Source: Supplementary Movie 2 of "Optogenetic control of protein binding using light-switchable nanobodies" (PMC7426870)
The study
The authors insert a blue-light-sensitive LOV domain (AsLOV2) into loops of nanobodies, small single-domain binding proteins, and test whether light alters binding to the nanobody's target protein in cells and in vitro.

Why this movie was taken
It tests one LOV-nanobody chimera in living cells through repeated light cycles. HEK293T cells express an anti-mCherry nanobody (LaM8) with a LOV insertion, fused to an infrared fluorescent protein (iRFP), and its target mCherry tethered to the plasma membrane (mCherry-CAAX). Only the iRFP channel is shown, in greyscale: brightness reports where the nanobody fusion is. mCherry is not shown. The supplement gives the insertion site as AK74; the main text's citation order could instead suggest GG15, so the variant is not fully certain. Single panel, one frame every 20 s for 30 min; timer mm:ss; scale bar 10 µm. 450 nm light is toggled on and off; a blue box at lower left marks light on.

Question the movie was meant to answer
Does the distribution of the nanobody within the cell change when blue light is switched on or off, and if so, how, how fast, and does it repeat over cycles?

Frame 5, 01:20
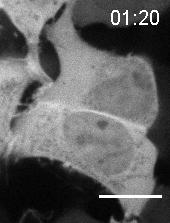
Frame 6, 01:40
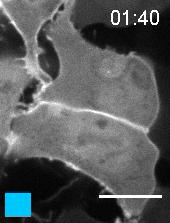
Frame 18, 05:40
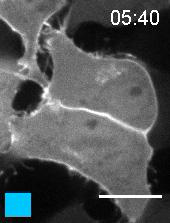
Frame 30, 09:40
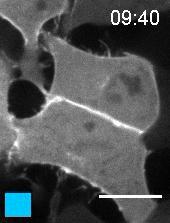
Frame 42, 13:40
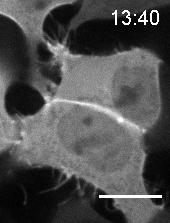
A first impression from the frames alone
Nuclear nanobody lags the cytoplasm by minutes, so the membrane acts as a sink that slowly drains the nucleus. Seen: at light-on the cytoplasm drops within one frame while both nuclei stay bright, changing from slightly darker than cytoplasm to equal or brighter. At light-off the cytoplasm rises within a frame or two while the nuclei do not, so they stand out as dark ovals. The lower nucleus then recovers slowly to 30:00. Established: proteins of this size cross pores slowly. Inference: a single light step acts like a photobleaching experiment for pore permeability, and light-driven capture outside the nucleus can slowly deplete it. Nuclear targets would then respond on a very different clock from membrane targets. Focus changes limit confidence.

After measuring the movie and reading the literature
Nucleus follows light-switched protein minutes behind cytoplasm
In two cells, light moves the nanobody out of the cytoplasm within 20 seconds while the nucleus does not step; in the one cell that could be followed to the end, the nucleus then falls and recovers over minutes, as expected for slow crossing of nuclear pores.

The nanobody fusion occupies cytoplasm and nucleus, but its target sits on the plasma membrane. If light switches binding on and the protein crosses nuclear pores slowly, the two pools should part company. They do, in 2 of 2 central cells. In the lower cell the cytoplasm drops from 145 to 99 grey levels within one 20 s frame while the nucleus stays at 120-122; in the upper cell it drops from 161 to 106 with the nucleus at 116. At light-off the cytoplasm recovers in about 30 s and neither nucleus steps with it.

The slow part rests on one cell, one light period. There the nucleus-to-cytoplasm ratio jumps from 0.83 to 1.24 and relaxes to 1.02 in light; at light-off it falls to 0.76 and returns to 0.84, its starting value. The nucleolus keeps its size through both switches, so focus is an unlikely cause. Bleaching is harder to dismiss for the fall in light: the field dims as much as the nucleus, and correcting by the field removes the fall, whereas correcting by the lower-cell window keeps it. Against bleaching, the ratio changes, bleaching alone fits worse than exchange (2.16 against 1.45), and the nucleus brightens again in the dark while the field dims. An exposed export signal would lower the ratio at light-on; it rises, and AK74 is scored as no export.

An exchange model describes the whole trace far better than instant equilibration (rms 2.6 against 16.3), but the time constant is 13 min overall and 3-7 min in light, and is not fixed by the dark phase. So the lag is seen; drainage to the membrane is inferred; permeability is not measured, and no nuclear bleach, z-stack or size series exists.

Other movies help little. In Movie 1, where light releases the nanobody, two cytoplasmic regions jump at once and nuclei mostly climb afterwards, before haze spoils it. In Movie 7 an actin nanobody swings twofold in the cytoplasm over five switches while the nucleus drifts upward regardless of light: insulation, without slow following.

The paper's Fig. 2d stills show the brighter nucleus, but only cytosol is plotted, and Fig. 3 has no nuclear nanobody data. A later LOV-release study reports the same nuclear lag, the same reason and the same use for measuring import and export. What remains is an ordinary instance and a caution: nuclear targets of this tool may respond in minutes, not seconds.

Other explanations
1. Focus or drift makes the lag (about 5%). Against: nucleolus unchanged and two cells respond in the same frame. Drift does affect later traces.
2. Bleaching is the main cause of the slow nuclear fall in light (about 25%). For: field mean falls 92 -> 77 in light, as much as the nucleus; nucleus/field does not fall. Against: local-window ratio falls, N/C falls, bleaching alone fits worse (2.16 v 1.45), and the nucleus rises 104 -> 118 in the dark while the field falls 84 -> 78.
3. Light-exposed nuclear export signal (about 7%). For: real in GG15, MG77, NA73. Against: it would lower N/C at light-on, which instead jumps up; original AK74 without mCherry changes only about -4% and is marked no export; none reported with the shortened LOV.
4. Nuclear retention by binding (about 10% contribution). Not testable here.
5. Cytoplasmic haze in the nuclear region. Against: it would make the nucleus step with the cytoplasm.

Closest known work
PMC8313864 (opened): LOV-controlled release from and re-binding to mitochondria. States that nuclear fluorescence rises and falls much more slowly than cytoplasmic, attributes it to nuclear entry and exit, and fits a three-compartment model, checked by FLIP, for import and export rates. Same: phenomenon, explanation, proposed use, including the draining (re-binding) phase. Differs: mitochondria, light releases rather than captures, Zdk fusions; published 2021, after the source. Left as new: only this instance, a LOV-nanobody captured at the plasma membrane.
PMC8387026 (abstract only): active light-driven export, t1/2 <30 s.
PMC13615496, PMC10900876 (abstracts only): anchor-away depletes nuclear proteins by tethering elsewhere.
PMC9437005 (abstract only): size-dependent passive passage through pores.

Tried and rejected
First upper-nucleus region drifted onto a nucleolus; replaced. First lower-right cytoplasm region left the cell at frames 42-46; replaced. Exponential fit of the dark phase: unbounded. Movie 1 nuclear-rise fit failed, haze rises from about frame 10 and blebs spoil light-off. Movie 7 nucleus drifts upward in light and dark alike, giving no exchange rate. Normalising the nucleus to the field to remove bleaching: inconclusive, the two proxies disagree.

